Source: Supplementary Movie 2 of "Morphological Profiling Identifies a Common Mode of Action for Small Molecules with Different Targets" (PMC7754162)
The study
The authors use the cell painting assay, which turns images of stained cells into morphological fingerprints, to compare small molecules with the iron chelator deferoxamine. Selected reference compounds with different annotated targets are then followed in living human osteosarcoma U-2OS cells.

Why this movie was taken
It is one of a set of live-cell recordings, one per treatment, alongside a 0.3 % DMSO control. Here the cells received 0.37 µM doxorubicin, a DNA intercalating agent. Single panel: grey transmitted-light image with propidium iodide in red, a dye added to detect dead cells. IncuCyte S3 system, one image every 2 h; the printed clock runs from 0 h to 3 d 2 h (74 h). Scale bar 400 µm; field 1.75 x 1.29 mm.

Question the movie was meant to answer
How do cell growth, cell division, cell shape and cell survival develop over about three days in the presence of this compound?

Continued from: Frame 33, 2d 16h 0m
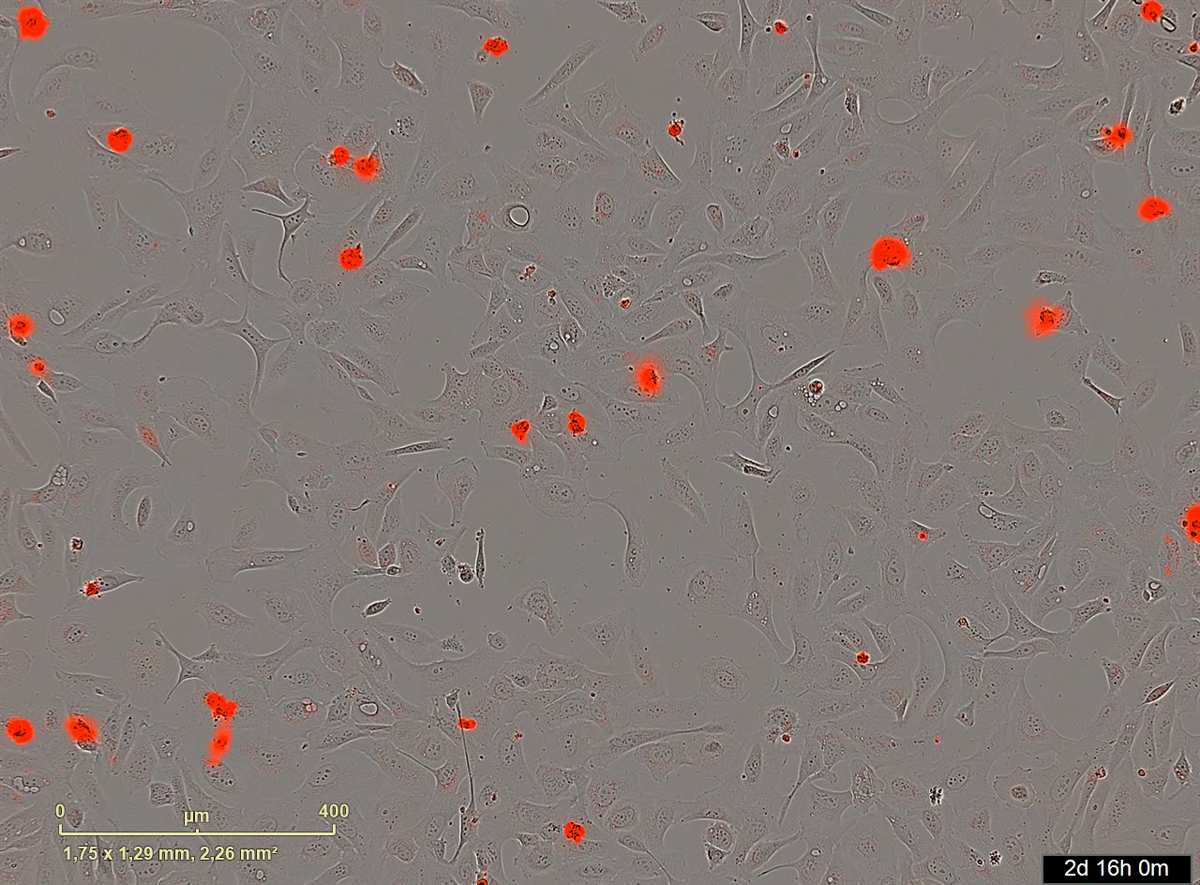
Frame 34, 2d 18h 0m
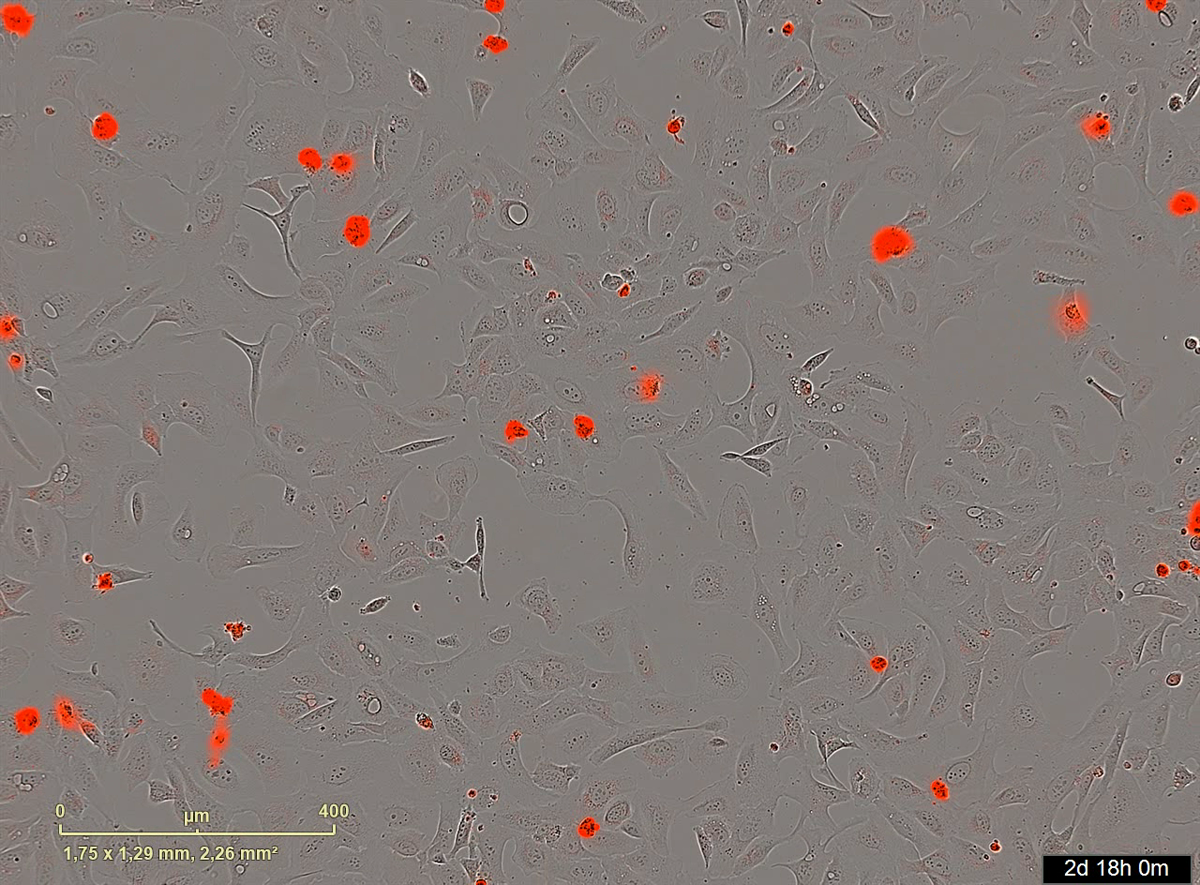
Cells that collapsed earlier keep losing membrane integrity, while the arrested survivors go on reshaping. The granular body at lower right, largely unstained at 64 h, is strongly propidium iodide-positive by 66 h, again collapse before leakage and consistent with late apoptosis. At lower left, a flat cell seen at 64 h is replaced by a stained granular cluster, so this death ran from spread cell to leaky fragments within two hours.

The towed corpse moves about another 45 µm with the living cell, and its granular core now lies within that cell's outline while the signal around it becomes more diffuse and paler; uptake remains unproven. Several other corpses, at upper left and upper right, shift by some 25–40 µm in different directions while many flat cells stay put. Corpses are therefore loosely held, and fluid drift may contribute to the displacement I attributed to towing. The shrunken cell just above stretches further without strong staining and now touches a process of the towing cell.

Most cells remain attached, nucleolated and often vacuolated, without clear mitotic rounding or gain in density.

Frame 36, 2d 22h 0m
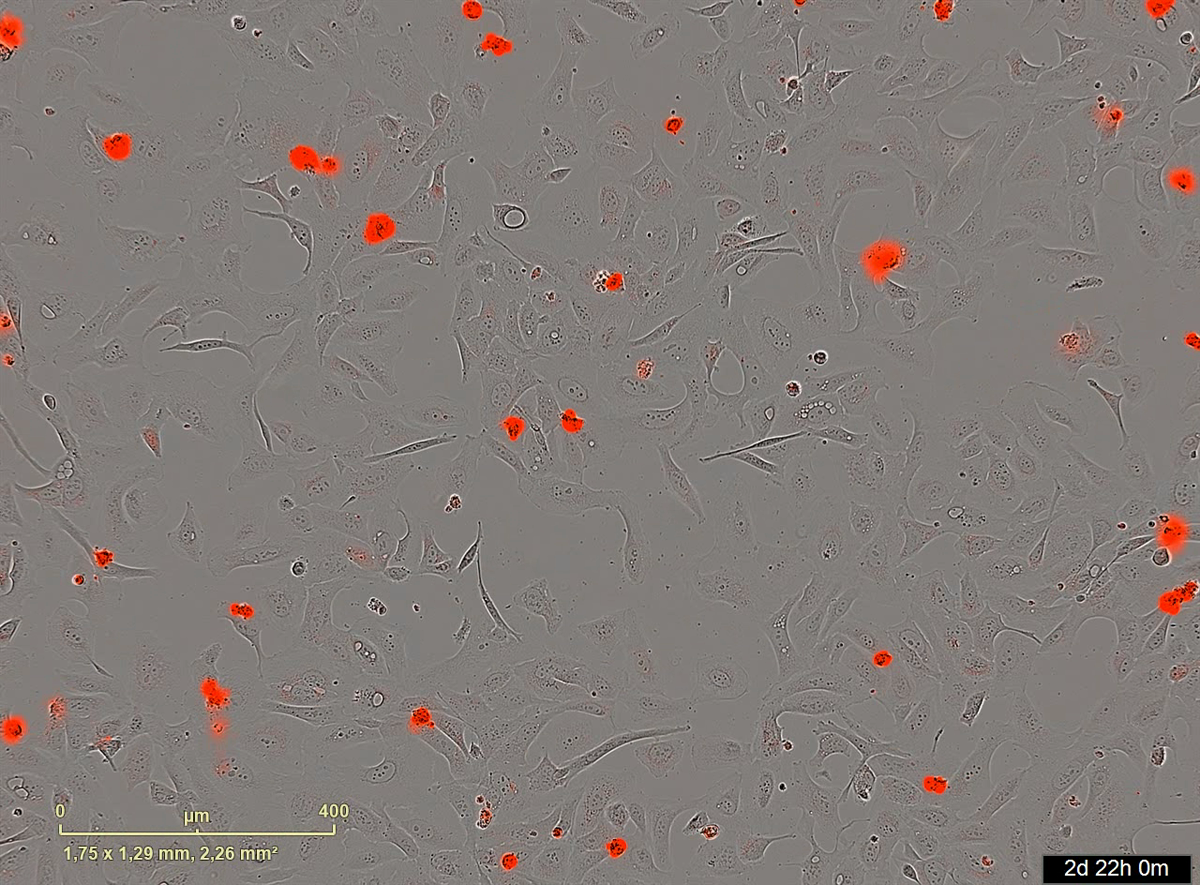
Late in the arrest, single cells are still passing from collapse to membrane failure, while most remain attached and nucleolated without clear mitotic rounding. Right of centre, a slender cell at 66 h becomes a compact, smooth, dark ball by 68 h. It is still unstained at 70 h, so its membrane holds at least briefly. Just below it lies a second, older ball: a contracted cell that still holds a vacuole-like body and only weak signal. At lower left, a spindle-shaped, unstained cell breaks into granular bodies by 70 h, which fits apoptotic blebbing. The stained cluster there compacts and brightens, and a weakly stained body near the bottom becomes strongly propidium iodide-positive.

Beside the older ball, clear bodies form an arc around the nucleus of a spread cell, which strengthens the case for vacuoles in a living cell.

The towed and central corpses fade to granular remnants, probably through loss of nucleic acids. The granular cell above the towed corpse shortens again by 70 h, once its link to the neighbour is gone, so its stretch was probably passive pulling, weakening my claim of recovery.

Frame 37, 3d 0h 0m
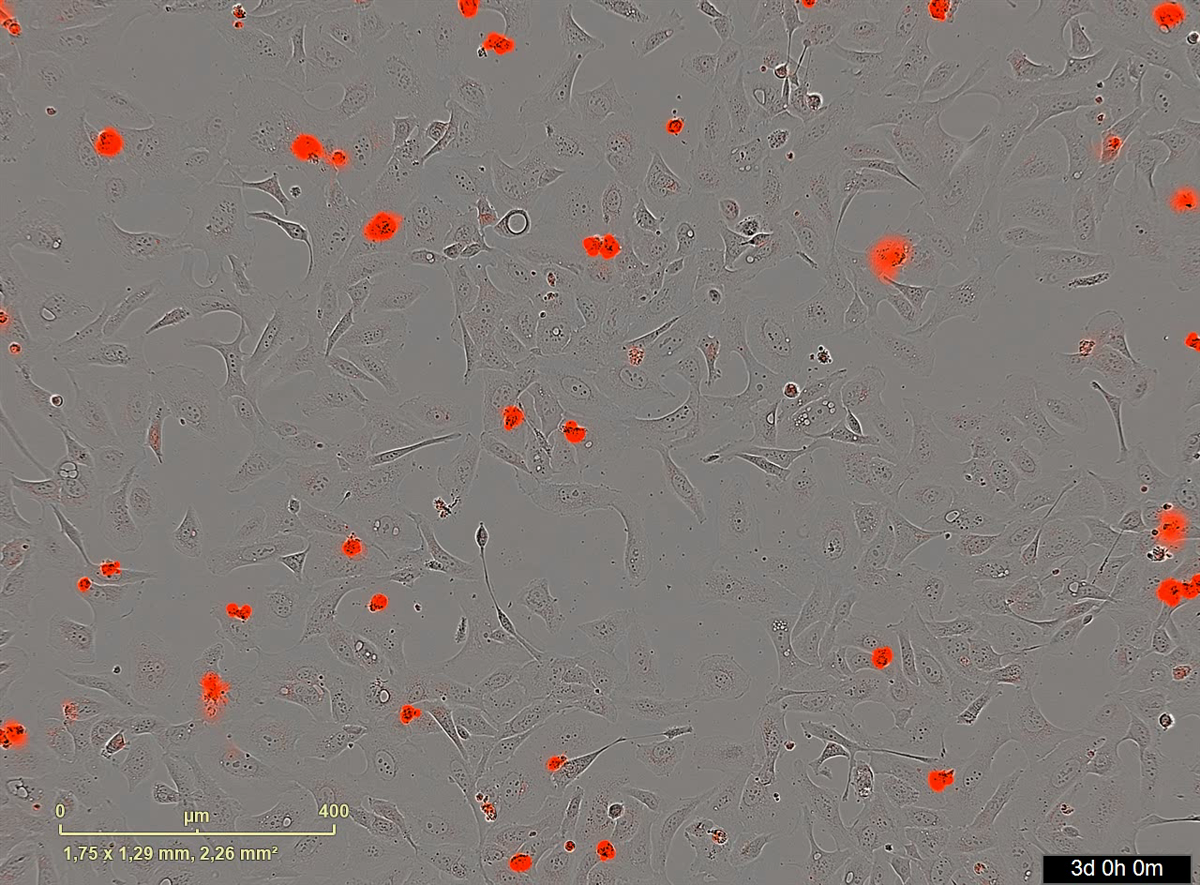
Several dying cells lose membrane integrity in this interval, by more than one route, while the arrested majority stays attached and nucleolated. Near the centre, the blebbed, unstained body beside a stained one becomes strongly propidium iodide-positive by 72 h, leaving a two-lobed corpse. A granular, rounded body at lower left also goes from unstained to strongly positive. Both show collapse before leakage, consistent with late apoptosis. Just above the second, a spread, weakly stained cell at 70 h is probably the one now rounded and bright, so leakage can still precede collapse.

Right of centre, the ball formed from the slender cell changes from smooth to granular, probably by blebbing, yet is still largely unstained, so its membrane has held for about four hours after rounding. The older contracted cell below it keeps only weak signal.

The slender cell below centre now has a small, swollen body at the end of a long, thin process, perhaps a tail it failed to retract. Vacuole-like bodies persist in spread cells. Open gaps and the lack of clear mitotic rounding show that the arrest holds at three days.

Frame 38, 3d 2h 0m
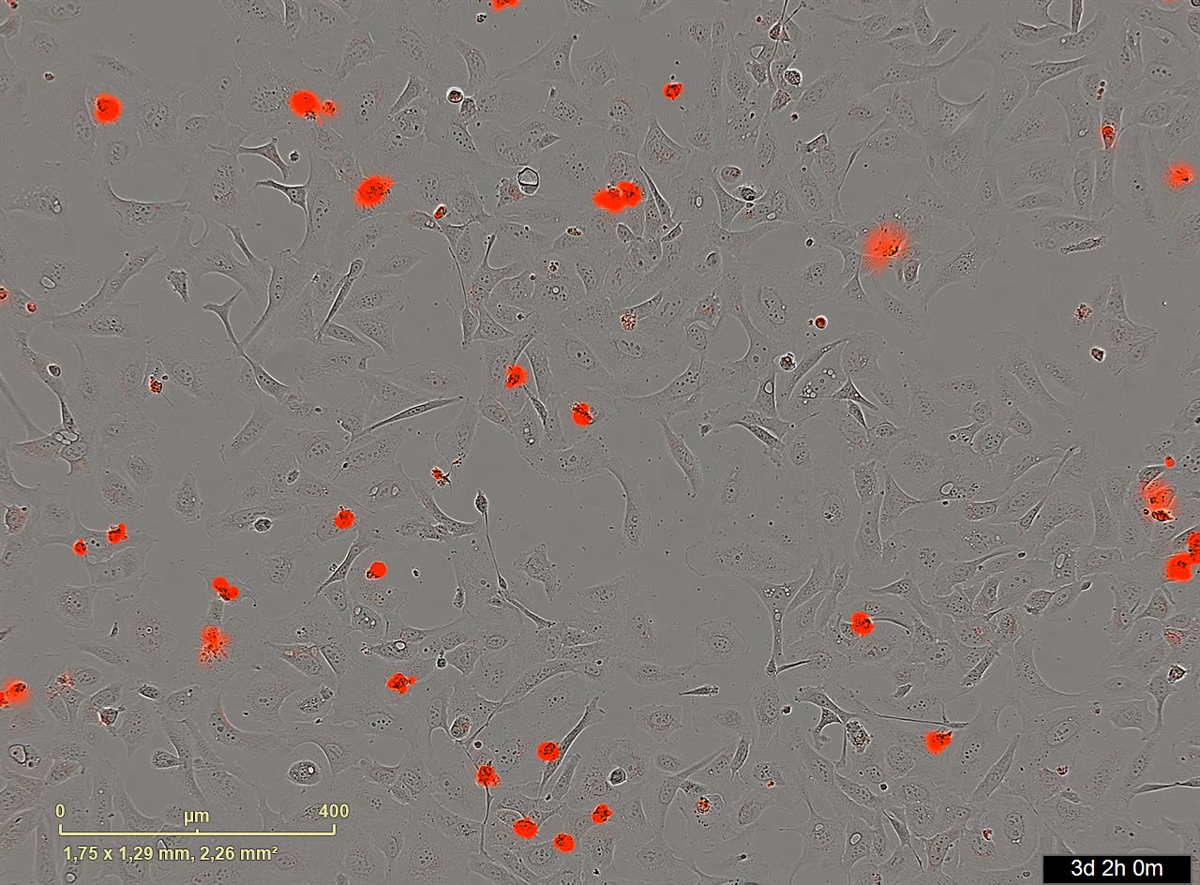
The arrest outlasts the recording, and cells are still dying one by one at its end. Right of centre, the ball formed from the slender cell, blebbed and unstained two hours ago, is now clearly propidium iodide-positive, about six hours after it rounded. The older contracted cell below it has stayed rounded with only weak signal for about twenty hours, so contraction need not lead quickly to membrane failure. A weakly stained, granular body near the bottom also becomes strongly positive. Toward the right edge, a slender cell has probably collapsed into an unstained, rounded body; at left, a weakly stained slender cell becomes granular fragments, so both orders of death persist. A newly rounded, refractile cell near the top has a granular interior; death seems likelier than mitosis, but one image cannot decide.

Most cells remain attached, nucleolated and often vacuolated, with open gaps, whereas the DMSO control is a packed sheet by this time. Over 74 h, growth is therefore limited mainly by lost division, with slow, probably apoptotic attrition adding to it. This fits persistent doxorubicin damage. The recording listed as roscovitine resumes rounding and keeps spreading over the dish, which makes that assignment less likely here, but neither p53 nor senescence was measured.

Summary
U-2OS cells under probable doxorubicin stop dividing but mostly stay alive. At 0-2 h they are flat and nucleolated, with about ten smooth, rounded, probably mitotic cells, and at least five divisions are completed. By 10 h almost no rounded cells remain, whereas the DMSO control keeps many. Cells already committed to mitosis probably finished, while the rest were held back, as expected if DNA breaks activate checkpoint kinases (not measured). Cells cover roughly 40 % of the field at the start and 57 % by 32 h through spreading, migration and some early divisions, then stay near 60 %; the control covers about 85 % by 32 h and is confluent soon after 48 h. Many arrested cells look broader and contain clear, vacuole-like bodies. Death proceeds singly. Propidium iodide-positive corpses in view number about 8 at 32 h, 13-16 at 48 h, 28 at 64 h and 30 at 74 h. Because old corpses fade and the field shifts, these are not cumulative counts. The control has a similar number at 32 h and far more, about 160, in its overcrowded sheet at 74 h. Many cells collapse hours before their membranes leak, which suggests apoptosis followed by secondary necrosis. Most survivors remain attached, motile and nucleolated at 74 h.

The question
The movie answers the question partly. Division falls sharply between 2 and 10 h and stays rare to 74 h, so growth stalls mainly through lost division, as the control's steady filling of the dish confirms; two-hourly imaging can miss some mitoses, and cells were not counted. Cell shape changes from compact polygons and spindles (0 h) to broader, often vacuolated cells (32-74 h), with a few very elongated ones. Survival is high early, then declines slowly and more noticeably after about 38 h (compare 32, 48, 64 and 74 h), although most cells survive. Since the control also loses cells once crowded, the corpse number alone does not measure drug killing; here, however, cells die while space remains. The cause is less clear. The movie has no treatment label, but the recording listed as roscovitine regains rounded cells and fills about 90 % of its field, unlike the lasting arrest here, which favours doxorubicin without proving it. Cell-cycle stage, p53 and senescence were not measured.

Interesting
1. Clear, round bodies accumulate in spread cells, travel with them and sometimes arc around the nucleus. Two cells carrying large ones collapse within two hours (by 48 and 60 h), yet many others survive. Similar bodies are frequent in the recording listed as topotecan, so they may accompany arrest by DNA damage in general. They could be swollen endosomes or lysosomes, macropinosomes or lipid droplets. I am fairly sure they are intracellular, but unsure of their identity. LysoTracker, dextran uptake and lipid dyes would distinguish these.

2. Cells die by more than one sequence: many collapse first and leak within about two to eight hours, some do both within one two-hour step, and others leak while still spread. One contracted cell stays only weakly stained for about twenty hours. This may reflect apoptosis alongside primary necrosis. The different orders are moderately certain, the mechanisms speculative. A caspase-3/7 reporter with propidium iodide, with and without a caspase inhibitor, imaged every 10 minutes, would test this.

3. Corpses swell for up to a day, become diffuse and fade, and one moves about 180 µm with a contracting living cell between 60 and 66 h, ending within its outline. Neighbours may tow, digest or engulf remains. Fading is clear, towing plausible since drift also moves corpses, and uptake unproven. Membrane-labelled survivors, pH-sensitive corpse dyes and added DNase would separate these.

